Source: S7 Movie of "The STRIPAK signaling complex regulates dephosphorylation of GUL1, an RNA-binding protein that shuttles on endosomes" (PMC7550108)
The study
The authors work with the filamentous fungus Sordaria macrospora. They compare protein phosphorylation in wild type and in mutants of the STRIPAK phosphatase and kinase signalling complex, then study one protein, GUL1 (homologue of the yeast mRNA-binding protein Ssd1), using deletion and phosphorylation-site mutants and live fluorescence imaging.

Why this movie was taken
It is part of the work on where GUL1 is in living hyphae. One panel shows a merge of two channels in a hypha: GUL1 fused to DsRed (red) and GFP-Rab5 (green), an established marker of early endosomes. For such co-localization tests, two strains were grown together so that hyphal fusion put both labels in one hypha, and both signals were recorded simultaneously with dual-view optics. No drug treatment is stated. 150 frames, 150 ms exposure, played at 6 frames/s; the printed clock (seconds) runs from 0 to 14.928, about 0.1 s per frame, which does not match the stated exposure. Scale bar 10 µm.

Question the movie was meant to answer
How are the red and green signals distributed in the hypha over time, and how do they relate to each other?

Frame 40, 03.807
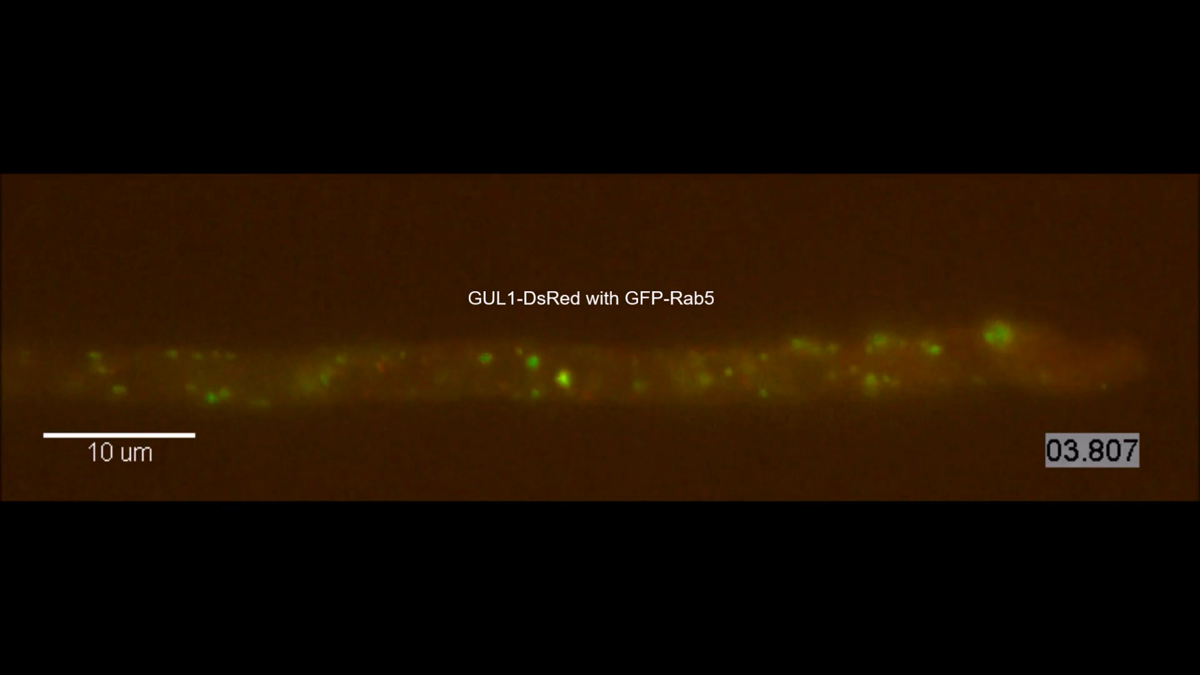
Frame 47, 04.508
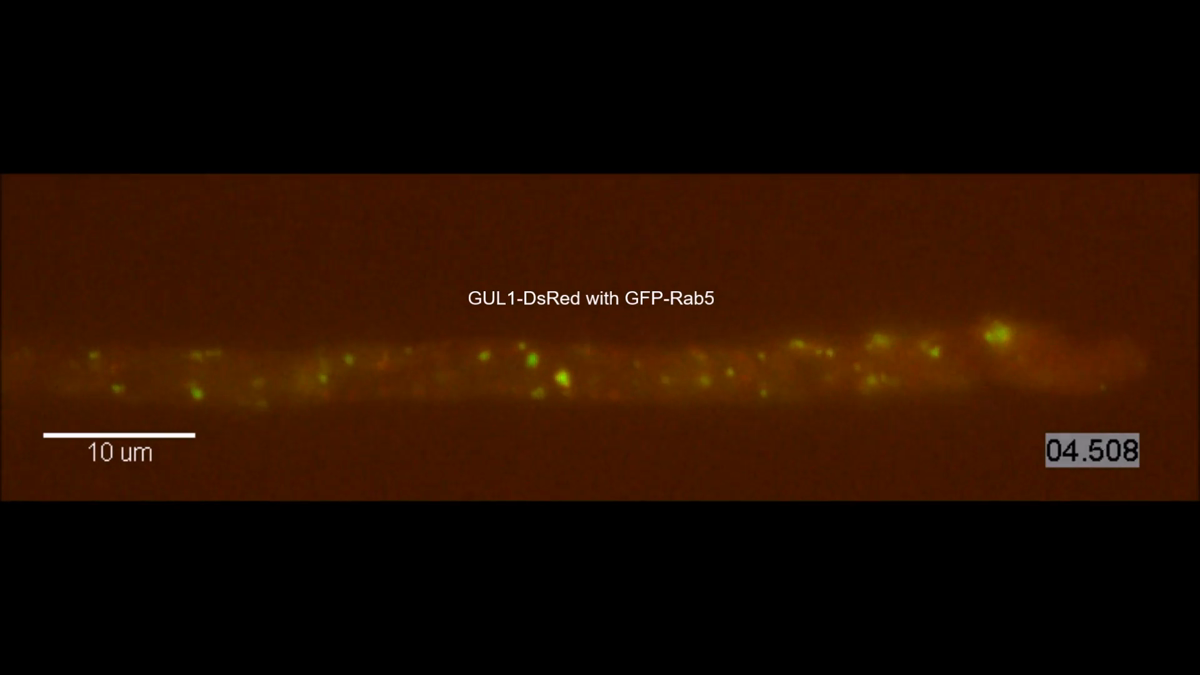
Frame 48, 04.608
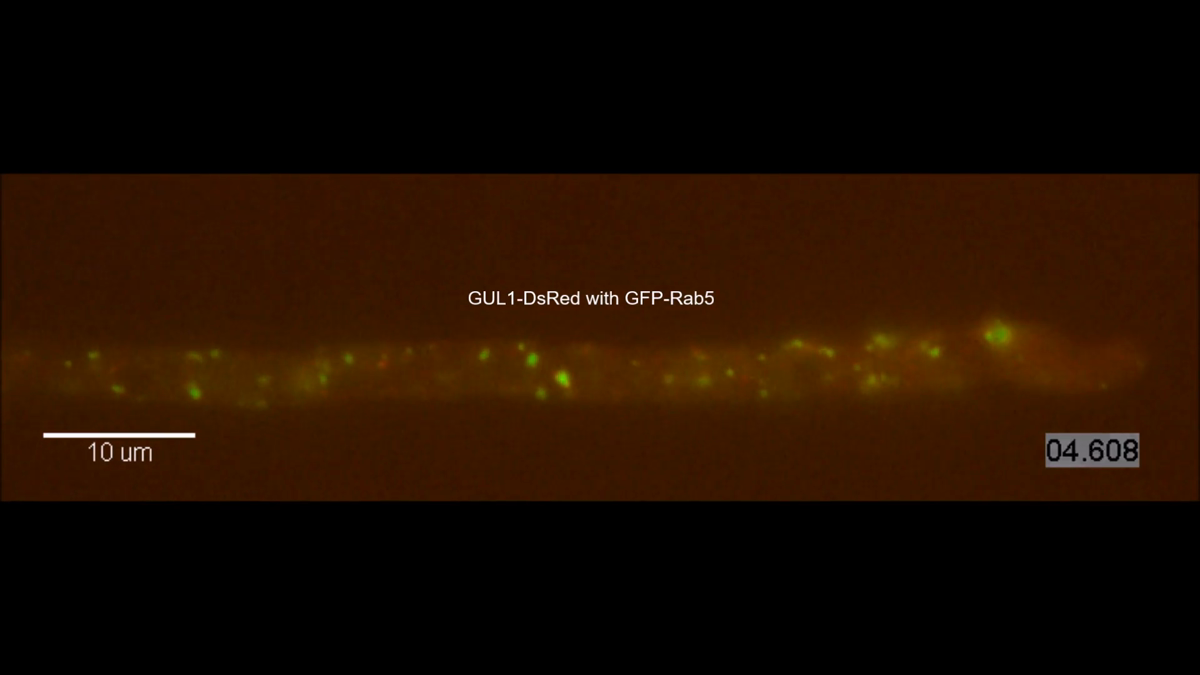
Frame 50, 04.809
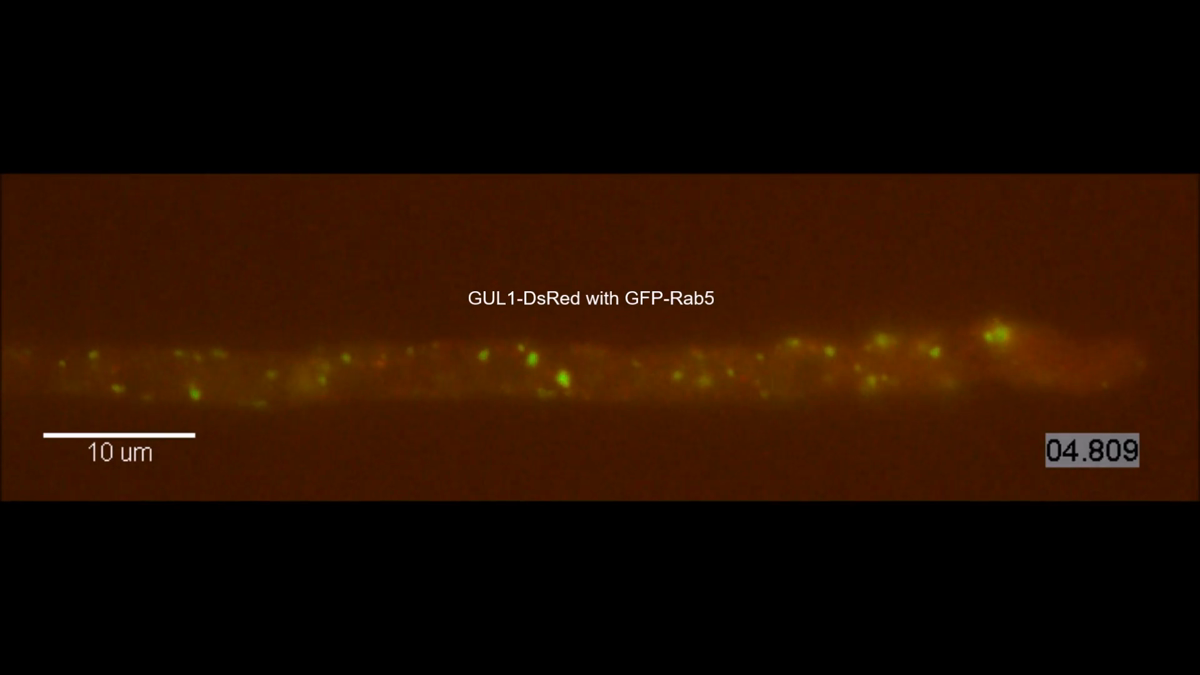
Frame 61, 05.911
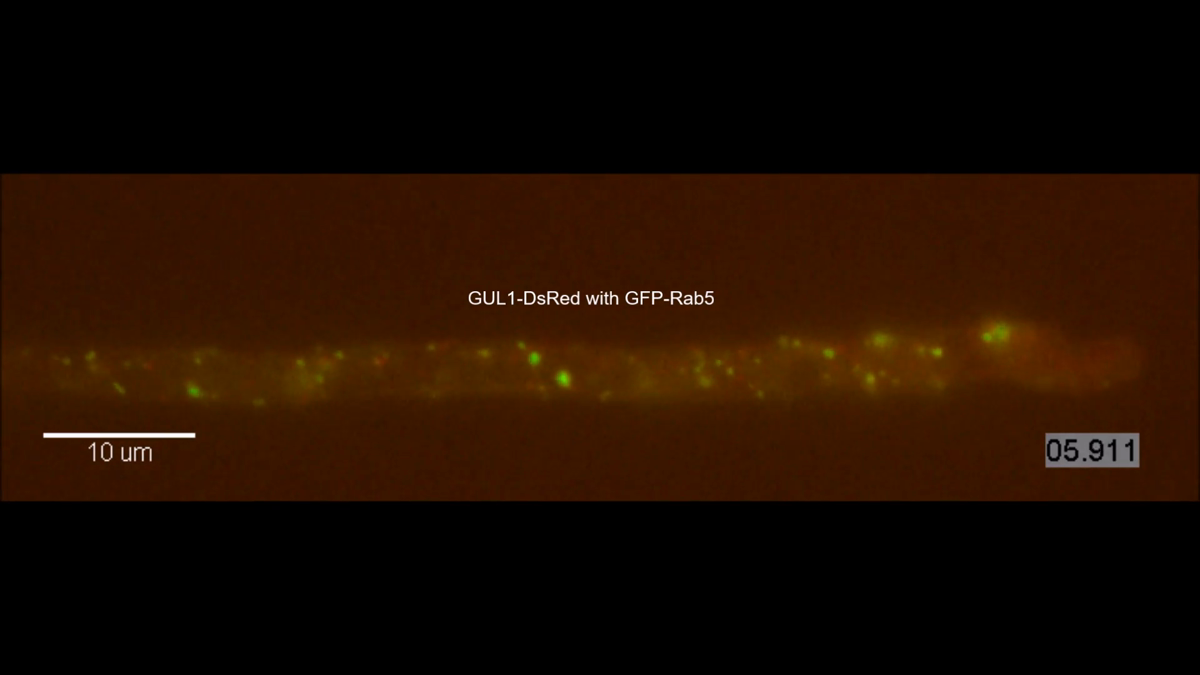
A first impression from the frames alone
GUL1 foci run long distances at endosome-like speed without a visible Rab5 partner. Frames and tracks in the notes show one GUL1 focus going about 4 µm tipward and another about 9 µm rearward, at about 2-3 µm/s, with no steady Rab5 spot beneath them. Established: in Ustilago, mRNA-binding proteins hitchhike on early endosomes, which would predict a Rab5 partner. Inference: some GUL1 rides endosomes with Rab5 below detection, a different organelle, or a motor linked more directly. The dual-view recording is simultaneous, so a moving partner should not be lost through a channel delay.

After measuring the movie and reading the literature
GUL1 spots run with little visible Rab5
In one fungal hypha, spots of the RNA-binding protein GUL1 run for micrometres with little or no signal of the early-endosome marker Rab5, in line with the roughly 50% co-localization the authors already plot, and the faint Rab5-channel signal that does move with GUL1 could be leakage from the red label.

Does GUL1, an mRNA-binding protein, run along the hypha without the early-endosome marker Rab5? What could not be tested comes first: there is no single-label bleed control, no second GUL1/Rab5 hypha with separate channels, and no motor mutant. Cause is therefore open, and everything below describes one hypha.

The two flagged runs are real. Movie S6 shows the same hypha and frames with the channels apart. One GUL1 spot goes 3.7 µm tipward at 2.45 µm/s, the other 9.2 µm rearward at 3.06 µm/s.

'No partner' is less secure. Under the tipward run the Rab5 panel has a faint spot that moves with it, several times dimmer than nearby Rab5 runs, although fixed-path shift nulls were not significant. The rearward run shows no Rab5 line by eye. Its path-averaged Rab5 signal exceeds the shift nulls, but that signal comes from places where it crosses standing endosomes; the last third has none.

Among 60 GUL1 runs, 23 have a clear co-moving Rab5-panel spot, against 5.5% in matched time shifts, and the excess vanishes within about four frames. Only one of those 23 is as bright as ordinary fast Rab5 runs. The detector finds 91% of spots that bright but just 56% of spots as dim as run A's, so the other 37 may hide dim partners. In reverse, 10 of 49 fast Rab5 runs carry a clear GUL1 spot, where a typical one would be found 99% of the time.

A caution weighs on the faint signal. A constant 20% leak of GUL1-DsRed into the Rab5 panel reproduces the census almost exactly. Rab5 present in proportion to GUL1 would look the same. Brightness of the two labels correlates weakly positively, which fits either and speaks against strict sorting.

The merge also overstates overlap, because its colours are mixed.

The paper already plots the main fact: about 50% GUL1/Rab5 co-localization, about 91% with Pab1, without discussing the remainder. One arrowhead pair in Fig 8A seems to mark two different runs about 1.8 s apart, read from a low-resolution figure. In Ustilago, the endosomal mRNA-transport protein Upa1 lies about 90% on Rab5a endosomes.

I judge Rab5-poor endosomes most likely (0.45), with Rab5-free carriers plus bleed-through close behind (0.35). What is left beyond the paper is a measurement caution and a hint of largely separate carriers. Unsaturated raw data, single-label controls and hook or kinesin-3 mutants would decide.

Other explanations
1. The dim signal is DsRed bleed-through, and most of these GUL1 runs have essentially no Rab5 (other organelle, or Rab5-free carrier): about 0.35. For: constant 0.20 bleed gives 22.5 of 60 against 23 seen, KS p 0.52; run A's ratio is 0.19; 39 of 49 fast Rab5 runs lack a clear GUL1 spot. Against: ratios in the 8 brightest GUL1 runs range 0.08-0.41; chi2 197 for 29 quiet runs against one ratio, with approximate errors; the authors count only about 5% GUL1/Rab7 overlap with the same optics. Static GUL1 spots gave ratios from -0.20 to 0.45, spoiled by neighbours.
2. Normal Rab5 endosomes missed by the analysis (noise, crossings, focus): about 0.15. Against: 91% of added spots at 9.6 are recovered.
3. Noise, drift, channel delay or repeated frames: under 0.05. GUL1 z 15-16; no repeats; alignment best at zero lag.
Merge colour mixing does not create the runs but inflates yellow: S7 red carries Rab5 (0.10) and green carries GUL1 (0.14); S8 shows a near-constant green/red ratio of 0.38-0.59.

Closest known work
PMC7550108 (source; opened): nearest. Same recording; about half of GUL1 signals Rab5-positive is already plotted. Left as new: only the separate-channel check that partners are dim, the reverse count, and the bleed-through concern, all in one hypha.
PMC4466420 (opened): Ustilago, dual-view; Upa1 about 90% on motile Rab5a endosomes, Rrm4 on Rab5a endosomes; in upa1 deletion, Rrm4 signals not associated with Rab5a show corralled movement. Differs: near-complete overlap in wild type, other proteins.
PMC9249222 (opened): Rrm4 needs its third MLLE domain for endosome attachment; same assay, no Rab5-free long runs in the passages read.
PMC10512220 (opened): Neurospora GUL-1 aggregates traffic on microtubules; no Rab5 test in the passages read.
PMC9882315 (abstract only): Woronin bodies hitchhike on early endosomes in Aspergillus; different cargo.

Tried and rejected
Measuring partners in the merged S7 movie: rejected, colours mixed; runs H and I look two-coloured there but have GUL1 of 0 and 0.5 in S6. First census: swamped by standing endosomes, replaced. Random-placement null (19 of 360) replaced by matched time shifts (25 of 451). First paths for run B and the two halves of the rearward run followed noise or neighbours; redone. Bleed test from the GUL1 drop: invalid, Rab5 saturated. Static GUL1 bleed controls: inconsistent. My earlier reading that spread in the ratios argues clearly against bleed: weakened, because a constant 0.20 fits the census. The idea that GUL1-rich means Rab5-poor run by run: not supported, the correlation is positive.

